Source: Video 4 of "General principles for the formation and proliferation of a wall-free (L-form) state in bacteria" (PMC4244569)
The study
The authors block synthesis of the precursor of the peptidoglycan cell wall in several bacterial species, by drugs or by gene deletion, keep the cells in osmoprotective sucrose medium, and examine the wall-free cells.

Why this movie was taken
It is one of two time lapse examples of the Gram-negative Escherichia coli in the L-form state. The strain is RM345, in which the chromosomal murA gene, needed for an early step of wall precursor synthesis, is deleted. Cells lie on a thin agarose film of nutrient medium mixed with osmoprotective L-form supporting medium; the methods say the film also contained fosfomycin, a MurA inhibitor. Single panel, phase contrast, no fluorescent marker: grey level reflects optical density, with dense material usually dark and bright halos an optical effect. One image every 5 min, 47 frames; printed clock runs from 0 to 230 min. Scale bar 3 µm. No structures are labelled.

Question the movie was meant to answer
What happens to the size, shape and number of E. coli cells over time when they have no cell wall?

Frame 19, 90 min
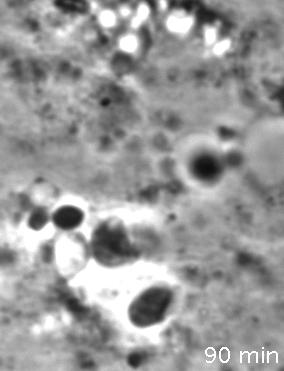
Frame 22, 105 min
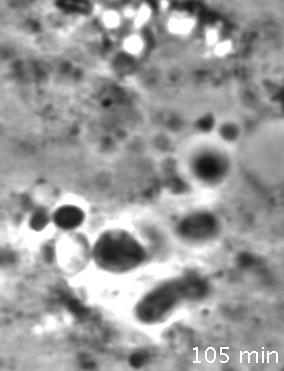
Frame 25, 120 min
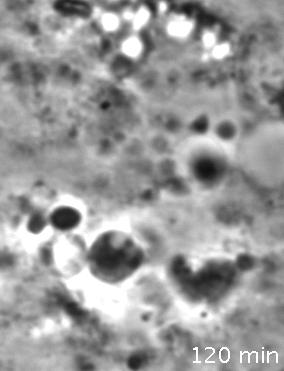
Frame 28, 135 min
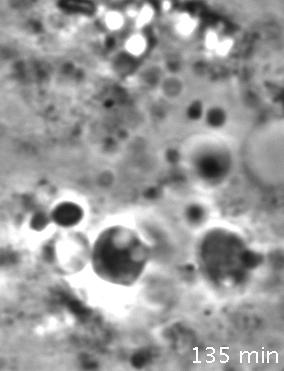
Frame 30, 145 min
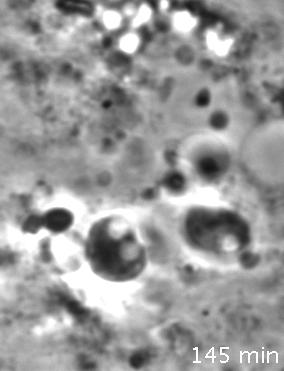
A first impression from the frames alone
A pale marginal blister is wrapped by cytoplasm and becomes an internal compartment, in both sister cells. Frames: the larger daughter's outer pocket starts as a pale patch at the cell edge (about 85-95 min) and bulges under only a thin grey rim at 150-155 min. By 170 min it is bordered by dark cytoplasm, including a new corner lobe. The smaller daughter's pocket follows the same route, from a bright edge indentation at 135 min, to just inside at 145 min, to ringed by cytoplasm at 175 min. Established knowledge: Gram-negative cells can widen the periplasm when the wall is missing, and large internal vacuoles are known in wall-deficient E. coli. Inference: cytoplasm may flow around a periplasmic blister or an infolding, so the lumen could be periplasm or medium bounded by inverted inner membrane. The same order in two cells makes chance less likely.

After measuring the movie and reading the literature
Edge pockets become ringed vacuoles in wall-free E. coli
In two sister cells of wall-free E. coli in one movie, a pale spot at the cell edge grew into a bright round compartment ringed by dense cytoplasm, but phase contrast cannot show whether it holds trapped medium, widened periplasm, or was internal from the start.

What the movie cannot test comes first: the content of the pockets and the membrane around them. That needs an impermeant dye, membrane and periplasm markers and 3D imaging. Cause is therefore inference throughout.

What is seen is that in 2 of 2 sister wall-free E. coli cells in this movie a pale pocket at the cell edge later appears as a bright round compartment ringed by dark cytoplasm. In the larger daughter it bulges beneath a thin grey rim at 150-160 min and is ringed by 170-180 min. In the smaller daughter a notch at 130-135 min is ringed by 160 min.

I measured the brightest path from pocket to outside, relative to the pocket. Open inlets score 0.93-0.95 and ringed pockets 0.45-0.5. The larger daughter's outer pocket falls from about 1.0 to 0.45, the smaller daughter's from 0.86 to 0.45, and in both the path itself darkens.

Several measurements go the other way. A second pocket in the larger daughter falls to 0.45 mainly because it brightens; a rim was already there at 130 min. A later daughter's edge pocket is still open or marginal at the end, 1.0 in three of four frames. The outer pocket returns to 0.73-0.80 under a thin rim at 210-225 min, and the smaller daughter's to 0.65-0.68. The smaller daughter reorients just as its pocket moves inward. The 85-95 min patch nearly vanishes during budding and may be a different object. Edge position is thus reversible, and a vacuole just under the envelope could pass for a blister.

I lean towards inward folding of surplus membrane followed by swelling (about 50%). Deep inlets occur in these cells, but none was followed to closure. An internal vacuole that merely touches the margin (30%) and widened periplasm (18%) stay open.

Video 3, the other E. coli movie, shows similar growing edge pockets by eye; sampled frames of two C. glutamicum movies do not.

The source paper's searched text and Figures 1-4 do not discuss these pockets; Figure 3B, the time-lapse figure, comes from Video 3. The nearest work opened reports everted-membrane vacuoles in enlarged E. coli spheroplasts, attributed to endocytosis; dye-tested invagination is known in Kitasatospora L-forms and proposed in Listeria. Only the time course in dividing E. coli L-forms is left as new.

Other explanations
1. Internal vacuole nucleated under the envelope, with the marginal look due to position and cell rolling (about 30%). FOR: outer pocket goes back from ringed to marginal under a thin rim at 210-225 min; the smaller daughter reorients exactly when its pocket moves in; the second pocket had a rim by 130 min. AGAINST: all three pockets are near the edge when first seen.
2. Widened periplasm, a blister later embraced by cytoplasm (about 18%). FOR: thin grey rim at 150-160 min and at 210-225 min; large periplasmic spaces are documented in E. coli L-forms and Gram-negative spheroplasts. AGAINST: no marker; a vacuole pressed against the envelope would leave the same rim.
3. Optical artefact such as halo, focus or saturation (about 2%). FOR: saturated halos hide rims. AGAINST: pockets persist and grow for 30 min or more while cells move.

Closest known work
NEAREST: PMC7582836 (opened, passages), review: vacuoles in enlarged E. coli and B. subtilis cells have everted membranes, suggesting endocytosis of the plasma membrane; cites Kuroda 1998 for E. coli (original not read). Same species and probably same structure. What is left as new: only the time course, edge to ringed, in 2 sister cells of a dividing E. coli L-form.
PMC9500057 (opened, passages): Kitasatospora L-forms invaginate and trap dextran, with time lapse; a monoderm. It cites Bendezu & de Boer 2008, whose title reports membrane involution and endocytosis in E. coli shape mutants (not read).
PMC5123018 (opened, passages): Listeria L-form primary intracellular vesicles look like medium in phase contrast and are proposed to form by invagination; a monoderm.
PMC7264237 (opened, passages): Gram-negative Lelliottia spheroplasts form vacuoles and, separately, a large periplasm; endocytosis provoked by microinjection.
PMC7991099 (opened, passages): vast periplasmic spaces during E. coli L-form conversion; wrapping into vacuoles not described in the passages.
PMC12912728 (opened, passages): Gram-positive protoplasts form vesicles by an endocytosis-like process.
PMC13074047 (opened, passages): vacuole-like structures in a stable E. coli L-form.

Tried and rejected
Dark-mask hole filling rarely segmented pockets because thin rims break the mask. An automatic blob tracker with first-minimum rim profiles drifted off the pockets. Snapping to the local maximum pulled early outer-pocket points into the halo, so those values come from the unsnapped run, whose printout was cut off after frame 42 of the second pocket. I rejected the second pocket as quantitative evidence of rim formation, because its ratio falls mainly by brightening. I looked for an open inlet closing into a vacuole at frames 39-47: none could be followed to closure.

